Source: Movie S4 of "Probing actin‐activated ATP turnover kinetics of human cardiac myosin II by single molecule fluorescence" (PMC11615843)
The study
The authors develop a single-molecule fluorescence assay of ATP turnover by human cardiac myosin motor fragments cross-linked to actin filaments held on a glass surface. They tested three ways of holding the filaments: streptavidin-biotin, chemically treated heavy meromyosin (NEM-HMM), and direct EDC cross-linking to nitrocellulose.

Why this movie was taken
It belongs to the comparison of immobilization methods and shows the direct cross-linking method. Purified rabbit skeletal muscle actin filaments, labelled with rhodamine-phalloidin (bright lines in greyscale), were cross-linked with EDC to nitrocellulose-coated glass in a flow cell; BSA (1 mg/mL), a surface-blocking protein, was then added. There are no cells. Single panel, apparently epifluorescence (63× objective, 200 ms exposure), 122 × 122 µm, 5 frames per second, shown in real time. No clock or scale bar is evident. The first and last frames show different filament patterns; whether the field of view was moved during recording is not stated.

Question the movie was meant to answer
How do the surface-attached filaments behave after BSA is added?

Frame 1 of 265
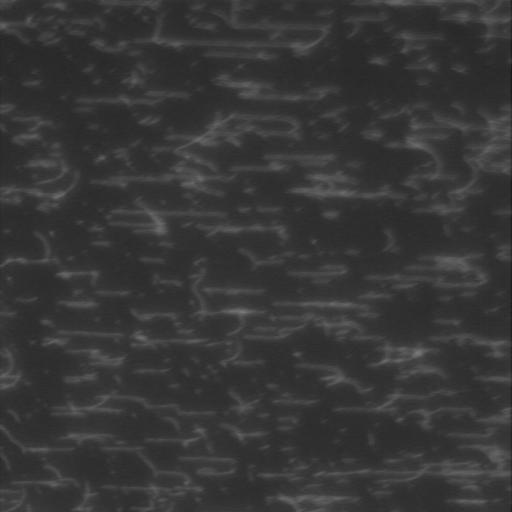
The system is purified actin on glass, with no cells and no motors mentioned in this preparation. Each filament is a two-stranded helix of rabbit skeletal actin about 7 nm wide, stabilized and made visible by rhodamine-phalloidin, so its apparent thickness is set by optics. In muscle, such filaments are the track that binds myosin and speeds its ATP turnover. To watch single turnovers here, the track must stay still while BSA covers the bare surface against nonspecific binding. EDC activates carboxyl groups so they can bond to amines, and is meant to fix actin to the nitrocellulose. The test is whether that hold survives BSA. A firmly bonded filament should keep its shape, whereas a loose one should bend thermally or drift with flow.

Many filaments lie roughly parallel, some tens of micrometres long, probably because flow combed them out as they landed. Others make hooks, hairpins and kinks, as expected if a semiflexible polymer is held at some points and free between them. Some segments look sharp and others smeared, which could mean slack stretches moving within the 200 ms exposure, though defocus or field movement would also blur them. One frame cannot show which segments are anchored.

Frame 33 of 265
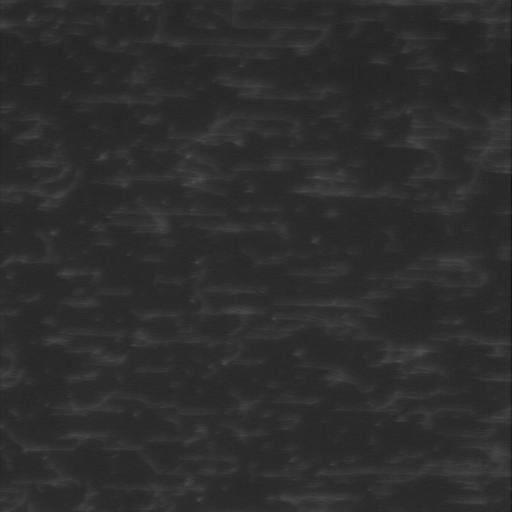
Over these roughly six seconds the actin filaments stay where they landed, but their rhodamine signal falls steadily across the whole field, to about half. The long parallel filaments, the hooks, the kinked cluster and even the short fragments can all still be found in the same places, so there is no sign of the population sliding away or washing off.

Photobleaching is the likeliest cause: continuous excitation destroys the dye while the polymer remains. Detachment should instead remove or displace filaments one by one, and rhodamine-phalloidin is known to leave actin over more than an hour [PMC12305204], far too slowly for this loss. A focus change is unlikely, because the outlines stay about equally sharp as they dim.

Filaments along the common alignment, segments lying across it and compact spots all fade at nearly the same rate. Such an even loss fits dye destruction on a fixed population. With no segment swinging visibly or blurring further than before, my earlier suggestion of moving slack stretches is weakened. Retained position fits attachment, but does not prove EDC bonds along each filament.

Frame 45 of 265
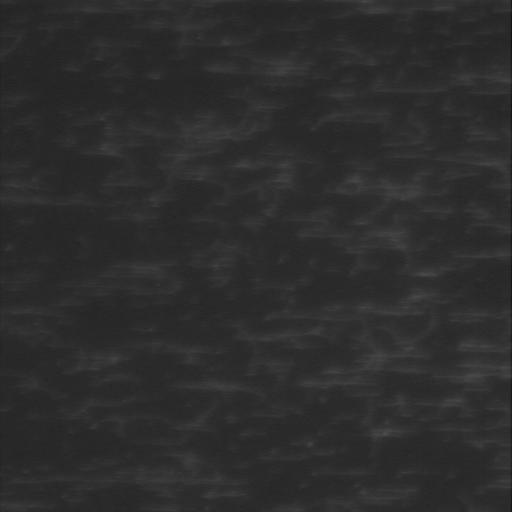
The actin filaments stay held to the glass while the whole field is shifted, most likely by moving the stage. For about the first 1.6 s they keep their positions and continue to dim. Every filament then streaks along the common axis at once, and a different view appears within under a second.

Part of the old population is still recognizable. A filament cluster, the kinked filaments beside it and a long straight filament reappear about 70 µm along that axis, with their relative spacing and shapes essentially unchanged. Free filaments carried by flow should bend, rotate and separate by different amounts, so this rigid displacement argues against BSA washing them off.

The filaments just brought into view look slightly brighter than those carried over, which strengthens photobleaching as the cause of the fade, though uneven illumination could contribute. The new area is also densely covered, so attachment is not confined to the first field. Remaining blur hides small bending motions, and retention alone cannot show that the bonds are covalent.

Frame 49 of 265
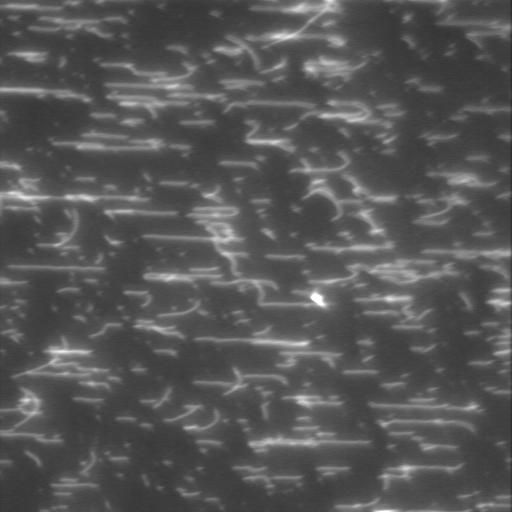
The actin filaments in this newly reached area are firmly held and still carry most of their dye. Over about 0.8 s the whole population streaks along one axis and then stops together as a dense field of sharp filaments. The stage has most likely moved again, since new filaments could hardly land in this pattern so fast.

The light rises across the field while the filaments are still smeared, which refocusing alone would not easily do. Rhodamine outside the earlier illuminated area was therefore probably spared, strengthening photobleaching over actin loss as the cause of the fade.

Hooks, loops and segments crossing the common alignment are now as crisp as the straight filaments. Large thermal swings during the 200 ms exposure would blur them, so most lengths are probably held at closely spaced points, further weakening my slack-stretch idea. The very bright compact body is probably an actin aggregate. Later frames of this area must show whether the hold lasts.

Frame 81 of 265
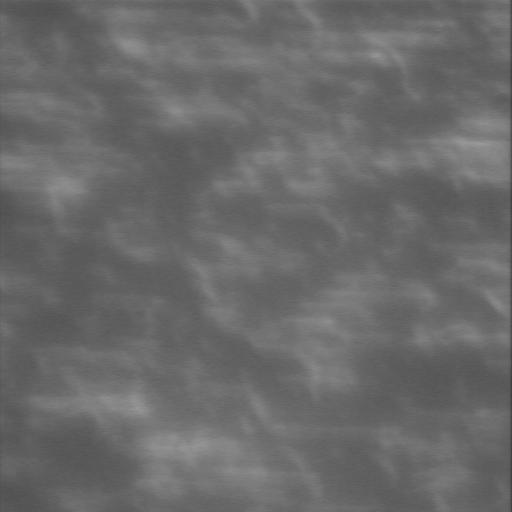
The actin filaments in the dense area keep their hold for the roughly two seconds it stays in view: hooks, loops and the compact aggregate hold their shapes and positions. A soft one-sided fringe appears along most filaments, on the same side, which suggests a change in focus rather than independent thermal waving.

The view then moves on. The aggregate and a pair of long parallel filaments are carried about 70 µm along the common axis with their spacing preserved, again as expected for filaments fixed to a moving stage rather than swept by flow. Further areas follow, all densely covered with aligned and bent filaments, so attachment after BSA is widespread rather than local.

The final smear blurs the entire field at once. Defocus, probably combined with stage travel, explains this better than sudden release of every filament, though attachment cannot be judged until sharp filaments return. Each area is seen too briefly to exclude slow detachment.

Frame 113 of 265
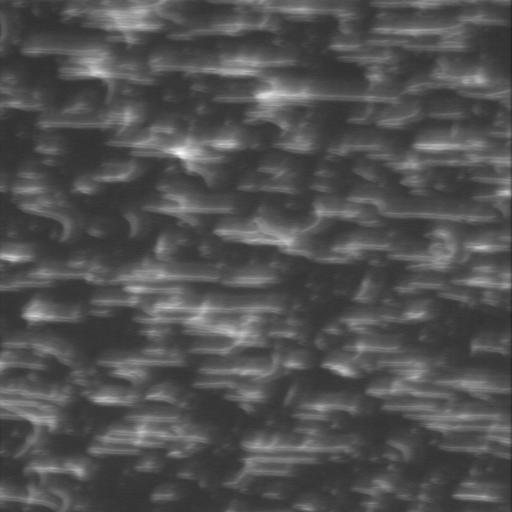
The actin filaments did not let go when the image blurred. About a second later the winding filament crossing the common alignment is sharp again, in nearly the place its smear occupied, among hooks, crossed filaments and many small spots. The spots are probably short actin fragments, which have the least length over which to bond, so their presence after BSA favours strong attachment.

The field is then carried off by stage travel rather than by release: the filaments leave faint ghosts over streaks, then full-width bands along the common axis, and within about 0.6 s a different, equally crowded area arrives. For almost four seconds its bright clusters and curved filaments hold their places to within about half a micrometre, with no peeling. Contrast rises sharply and then softens again near the end, as a passing focus would produce, without new actin arriving or leaving.

In this second area the blur changes direction while the filaments stay put, which suggests astigmatic defocus. A shared-axis smear alone therefore does not prove travel, whereas full-width bands or displaced, recognizable filaments do. Fine thermal bending remains unresolved.

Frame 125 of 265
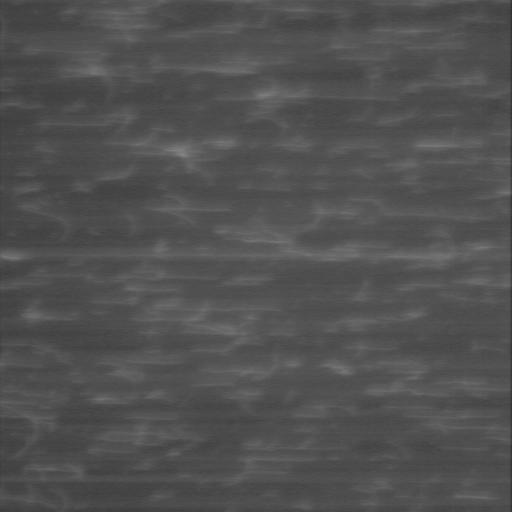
The actin filaments keep their hold for another two seconds or so, and the abrupt fade at the end is probably stage travel rather than release. The bright clusters, the branched-looking bundle and the curved filaments soften briefly, then sharpen in the same places with the same outlines. Phalloidin-stabilized actin is known to bend thermally over tens of micrometres when free, so unchanged hooks and intact short fragments argue for frequent attachment, though fluctuations below the optical blur would be missed.

In the last frame the same filaments persist as faint ghosts at their old positions over streaks along the common axis, and the dark background brightens. Filaments that rested for part of the exposure and were then carried sideways together would leave this trace; bleaching or detachment would not raise the background. My caution about shared-axis smears still holds, but here the ghost-plus-streak pattern favours real travel over astigmatic defocus. No filament is seen leaving the surface.

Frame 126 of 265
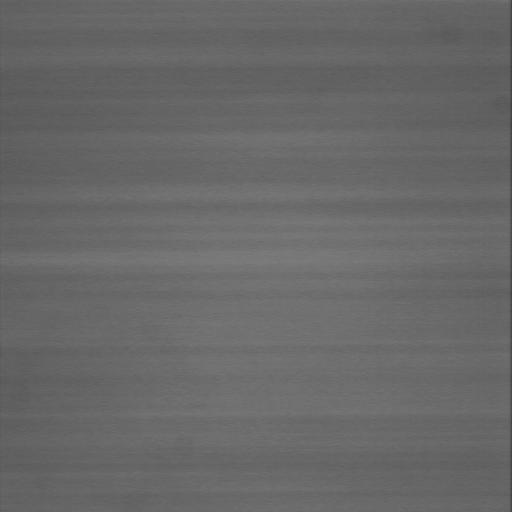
The actin filaments are most likely still fixed to the glass, now being carried through the view too fast for any one of them to be resolved. Within 0.2 s the ghosts of the clusters and curved filaments disappear, leaving continuous bands along the common axis. This supports stage travel: the earlier exposure probably included a moment of rest, and this one does not. Bands crossing nearly the whole 122 µm field suggest travel of roughly that distance in one exposure, several hundred µm per second.

BSA releasing every filament within a fifth of a second is much less likely, since detached filaments would rotate, spread out and leave focus. The overall glow also rises rather than falls, perhaps because less bleached actin is sweeping past, though defocus or display scaling could contribute. This frame cannot itself test attachment; that must wait until the filaments are sharp again.

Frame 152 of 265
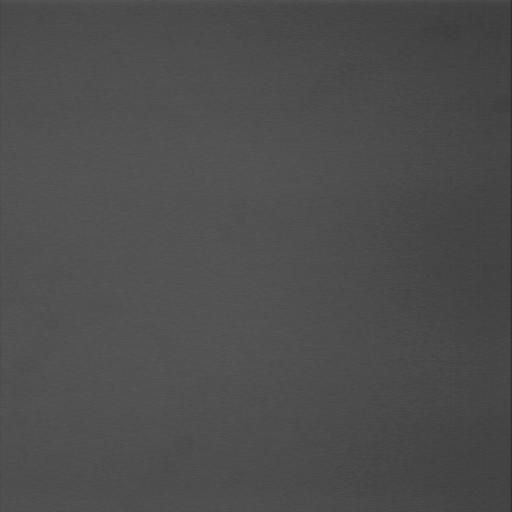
The actin filaments were still on the glass when the fast sweep ended: within 0.8 s a crowded area is sharp, with hooks, wavy filaments, short fragments and two very bright compact bodies, probably aggregates. These are apparently not the filaments seen before the sweep, so they confirm widespread attachment after BSA rather than retention of particular filaments. Their coverage is patchy, and the dark gaps are presumably the BSA-covered surface.

About a second later everything streaks again, and both aggregates have moved roughly 13 µm along the common axis with their spacing kept, as expected for stage travel with a fixed population.

The filaments then dissolve into soft clouds, bands and finally a dim, nearly featureless glow. Clouds fit dense and sparse actin patches seen out of focus. The falling light suggests more than defocus, perhaps a sparser region or the edge of the actin-covered area. Mass release is not shown, but attachment cannot be judged here until focus returns.

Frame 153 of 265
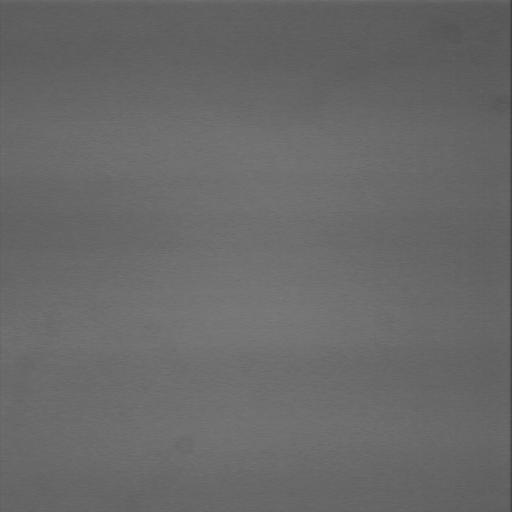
The actin filaments remain unresolved, but labelled actin is probably still on the glass and passing through the view out of focus. In 0.2 s the glow rises across the whole field and broad, faint bands appear along the common axis. Defocused patches of dense and sparse filaments, drawn out by stage travel, would give this pattern.

Neither the dye nor the polymer is likely to be responsible. Bleached rhodamine does not recover in this way, and filaments could hardly bind to the surface in such numbers so quickly. Fresh, less bleached actin entering the light is more plausible, though a change in focus, illumination or display scaling could contribute.

The returning light makes the edge of the actin-covered area, which I suggested for the previous dimming, less likely than a passing sparse patch. Without sharp filaments, this frame says nothing about whether they remain attached after BSA.

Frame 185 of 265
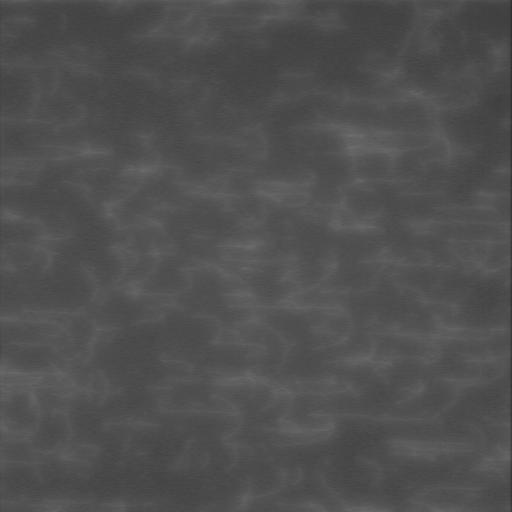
The actin filaments were still attached beneath the featureless glow. About two seconds later a crowded field of aligned filaments, hooks, short fragments and one bright aggregate comes into focus. The soft clouds just before and about a second after it occupy much the same places as its dense filament clusters, and the dark patches match its sparse areas. This supports my reading of clouds as defocused actin and argues against release: filaments let go into solution would lose that pattern.

The clouds then dissolve into an even, dimming glow for roughly two seconds, without the bands that marked stage travel. Faint filaments follow, and for one exposure they are thin and crisp before softening. They match none of those just seen, although they share the alignment axis and include many curved segments. The focus has probably moved through the chamber to a second actin layer, perhaps on the opposite wall of the flow cell, although an unseen sideways move cannot be excluded. Their contrast is only about a fifth as strong, so focus alone does not explain it; glow from the other layer, poorer imaging through the solution, bleaching or sparser labelling could. The curved shapes fit surface-held filaments, but the view is too brief to test thermal bending.

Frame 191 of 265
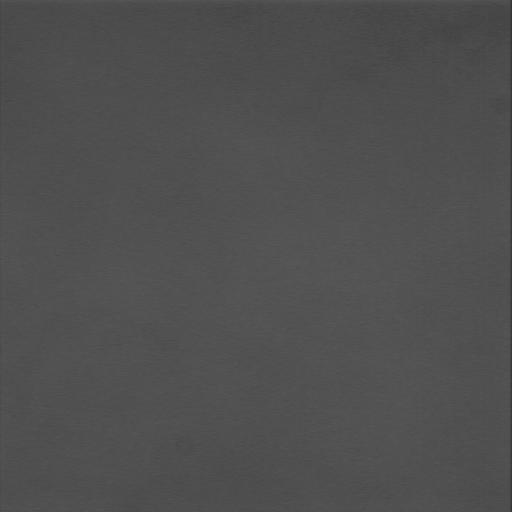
The actin filaments are most likely still on the glass and have only gone out of focus again. Within 0.2 s the faint filaments spread into soft clouds, and the brightest cloud sits where the densest filament cluster was. It broadens nearly in place, then merges into an even glow over the next half second or so. The dark gaps brighten slightly as the filaments fade, so their light appears to be redistributed rather than lost, which argues against bleaching.

Release from the surface would be too slow to do this. A free filament 10 µm long is expected to diffuse only about a micrometre in a second, whereas this pattern is erased across tens of micrometres, and no filament drifts off or leaves a streak. With no travel bands either, the focus has probably moved past this faint actin layer while the stage stayed at rest. The flat glow that persists to the end cannot show whether the attachment lasts.

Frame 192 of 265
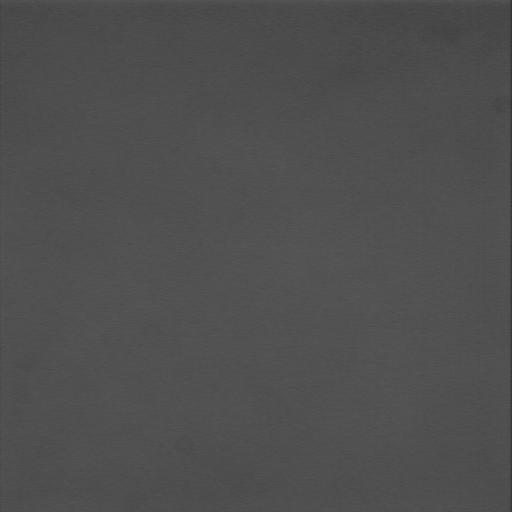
The actin shows no visible change over this 0.2 s: the field keeps the same even, dim glow, with no filament, cloud or streak emerging from it. Surface-held filaments far out of focus would look like this, and the sharp actin that has returned after earlier blank spells makes that the likeliest state here too.

The steady glow is weak evidence, though. Rhodamine-phalloidin on defocused filaments probably supplies part of it, but unbound dye, loose actin in solution or camera background could add to it, so its brightness cannot be read as the amount of actin still on the glass. Nor does one unchanged interval rule out slow bleaching. Whether these filaments have kept their hold after BSA can be judged only if they come back into focus.

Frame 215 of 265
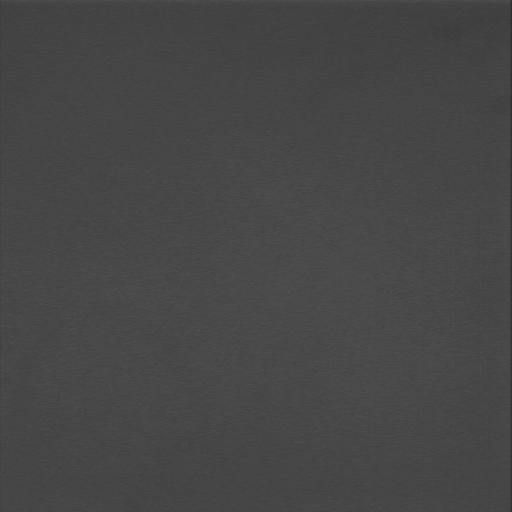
The actin filaments stay hidden for another 4.6 s while the glow falls slowly across the whole field, by roughly a tenth, with no filament, streak or focused patch appearing. Photobleaching of rhodamine on filaments still held but far out of focus is a likely cause. The loss is gradual and field-wide, like the early fade of filaments that visibly stayed in place, and the previous interval was too short to reveal it.

The decline hints that part of the light comes from dye that stays in the illuminated area, since freely diffusing dye would be partly replaced from outside within seconds. Further defocus, or slow travel over sparser actin, could also dim it. The specks that stay put are probably in the optics, so they cannot show whether the stage moved. Detachment is neither shown nor excluded, and the dimming should not be read as actin lost after BSA.

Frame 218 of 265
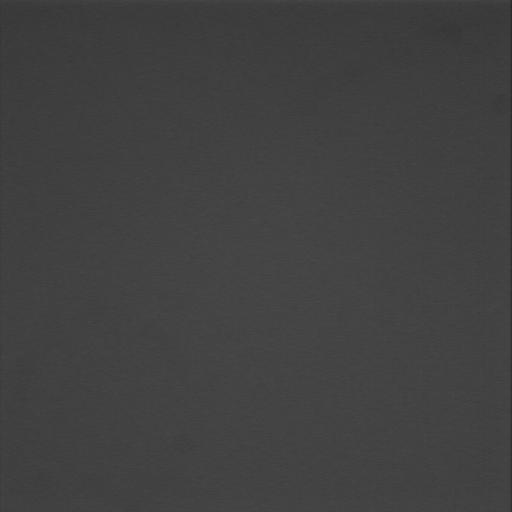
The actin is still held behind the glow, in two layers that come partly into view one after the other and are lost again within 0.6 s. The first soft clouds, drawn out along the common filament axis, have the same arrangement and position as those around the faint, curved filaments seen more than five seconds earlier. The clouds 0.2 s later differ from these, but match the clouds around the crowded area with the bright aggregate seen about nine seconds earlier. The stage has therefore most likely stayed at rest while the focus swept back through both layers, probably filaments on the two opposite walls of the flow cell.

Filaments released into solution could hardly keep two separate patterns in place over this time, so the match argues strongly against mass release in either layer after BSA. No individual filament is resolved, however, so the hold of single filaments is not tested.

The final glow is about 8% dimmer than before, a faster loss than the preceding slow decline. A focal plane now beyond the second of these layers explains that better than bleaching.

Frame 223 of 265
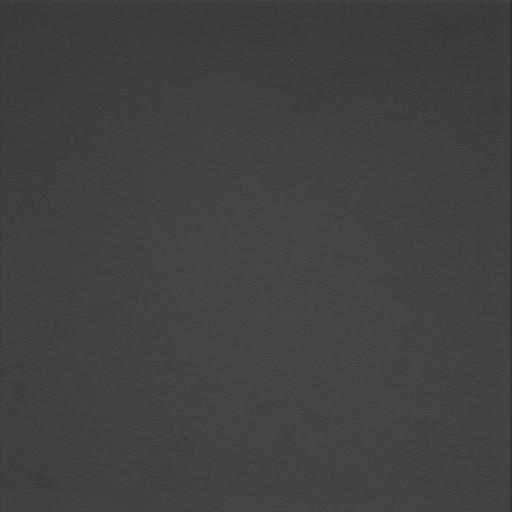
The actin filaments stay unresolved for another second, with no filament, cloud or streak emerging, so this interval shows neither that they hold to the glass after BSA nor that they let go. The field-wide glow wavers by only a few percent, dipping slightly and then returning to about its starting level.

Bleached rhodamine would not be expected to recover like this, and actin could hardly leave and rebind so evenly within a second, so the wavering says nothing about the amount of actin. Small changes in focus, illumination or display scaling could all cause it. The several-percent drop I noted last time is similar in size, so it too says little about dye or actin lost.

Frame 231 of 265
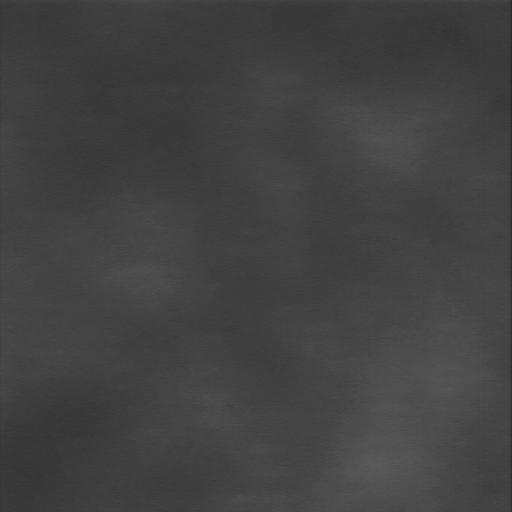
The labelled actin is still arranged in dense and sparse patches on the glass, and is now coming back toward focus. The even glow persists for about a second, then broad, faint patches appear and become more distinct over the last 0.2 s or so. The patches repeat, in nearly the same places, the clouds around the crowded area seen some twelve seconds earlier, and the second set of clouds glimpsed a few seconds ago. The stage has therefore probably stayed at rest while the focus moved, and this is the same layer of filaments.

The areas between patches darken slightly as the patches brighten. Rhodamine light is therefore being gathered back toward its sources, the reverse of the earlier loss of focus, rather than added by newly bound actin. A pattern kept for this long across tens of micrometres again argues against mass release after BSA. Single filaments remain unresolved, so neither their anchoring nor their thermal bending can be judged yet.

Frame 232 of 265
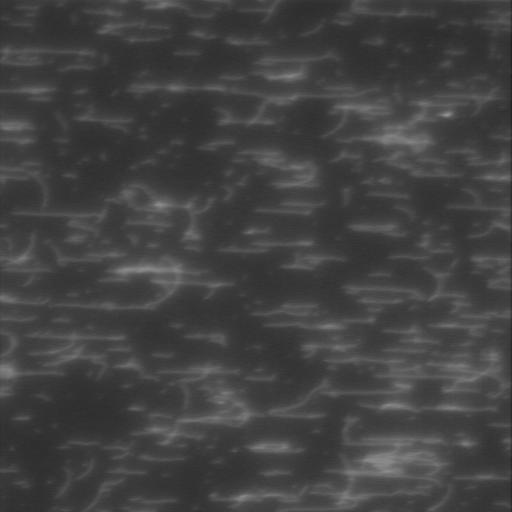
The same actin filaments seen in focus about 13 seconds ago are back, still in place: within 0.2 s the clouds resolve into the crowded field with the large hook, the loop beside it, the bent segments and the short fragments, in the same arrangement to within about a micrometre. Every filament cluster and fragment I can match is retained. This is the longest test of the hold so far, and the strongest evidence that neither filaments nor fragments let go after BSA while the glow hid them.

The gaps darken as the filaments sharpen, so rhodamine light is being refocused rather than added. The filaments that appeared in between therefore most likely lay at another depth, on another surface, rather than in another area.

Their signal is less than half what it was. Bleaching during continuous illumination probably accounts for part of that, and incomplete focus for the rest: segments crossing the common alignment remain broad, and aligned ones are drawn out. That blur still hides fine thermal bending.

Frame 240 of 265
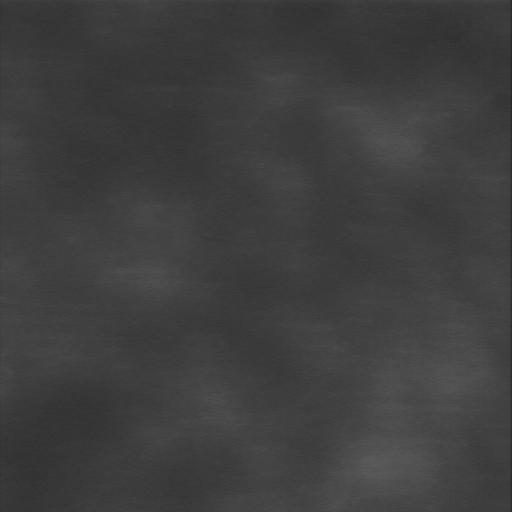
The actin filaments stay in place through another full loss and return of focus. Within about 0.8 s of the last view they dissolve into clouds and re-form with the hook, the bent filament and the dense clusters unchanged in shape and spacing. They then fade again into clouds that still mark the same clusters and sparse gaps, so the stage is at rest and only the focus is moving. Filaments released into solution would not be expected to regain the same bends and neighbours.

During the first blur, segments crossing the common alignment briefly stand out as thin lines while the aligned ones smear. This favours astigmatism as the cause of the drawn-out filaments, and shows that those broad segments were not necessarily waving thermally. The interval itself adds under two seconds to the roughly 13 s over which this population has already held, and small fluctuations remain hidden.

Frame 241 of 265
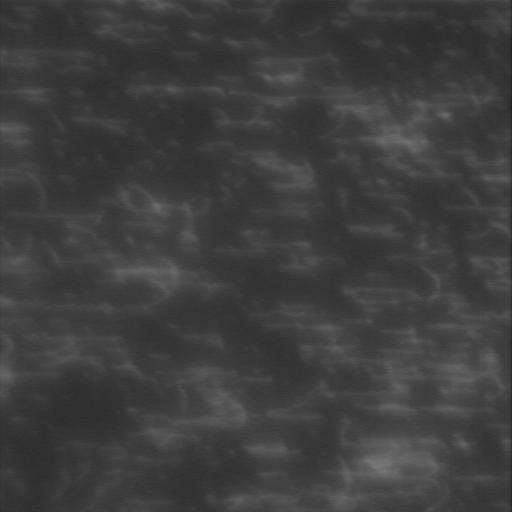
The actin filaments are still held where they were, and within 0.2 s they come back out of the clouds. The brightest clouds resolve into dense filament clusters in nearly the same places, including the hook, while the sparse gaps between them darken slightly. As before, rhodamine light is being gathered back toward the filaments, with no sign of new actin binding.

One exposure is a weak test of attachment, because even a freed filament would diffuse less than a micrometre in 0.2 s. The bends say more, since the hook and the smaller curved filaments now appear about 15 s after this area was first sharp. A free actin filament about 10 µm long is expected to relax its bends in roughly a second, so the persistent curves of about that length are probably pinned at several points after BSA. The large hook alone would be a weaker test, because longer filaments relax far more slowly.

Aligned filaments still look drawn out along the common axis, probably from residual astigmatic defocus, which leaves fine thermal bending unresolved.

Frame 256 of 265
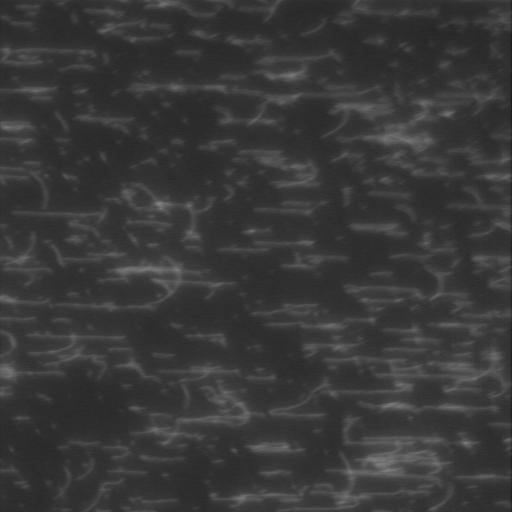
The actin filaments hold still for about three seconds after BSA while their rhodamine bleaches, in the longest clear stretch of this area so far. Within about 0.4 s they sharpen in place, and then the hook, the Y-shaped junction, the bent segments and the dense clusters keep their shapes and spacing. With no branching protein mentioned, the Y is probably filaments that landed across each other.

Short fragments give the stricter test. A free filament of 1–2 µm would be expected to tumble and wander a few micrometres in this time, yet those I can follow stay put. Nearly all the filaments and fragments that can be matched are also where they were about 18 s ago, when this area first came into focus, so the hold is not just a brief one.

The signal falls by about a quarter over the last 2.4 s while the outlines remain about equally sharp, so bleaching fits better than defocus or actin loss. No filament peels off, although submicrometre bending and slower release remain untested.

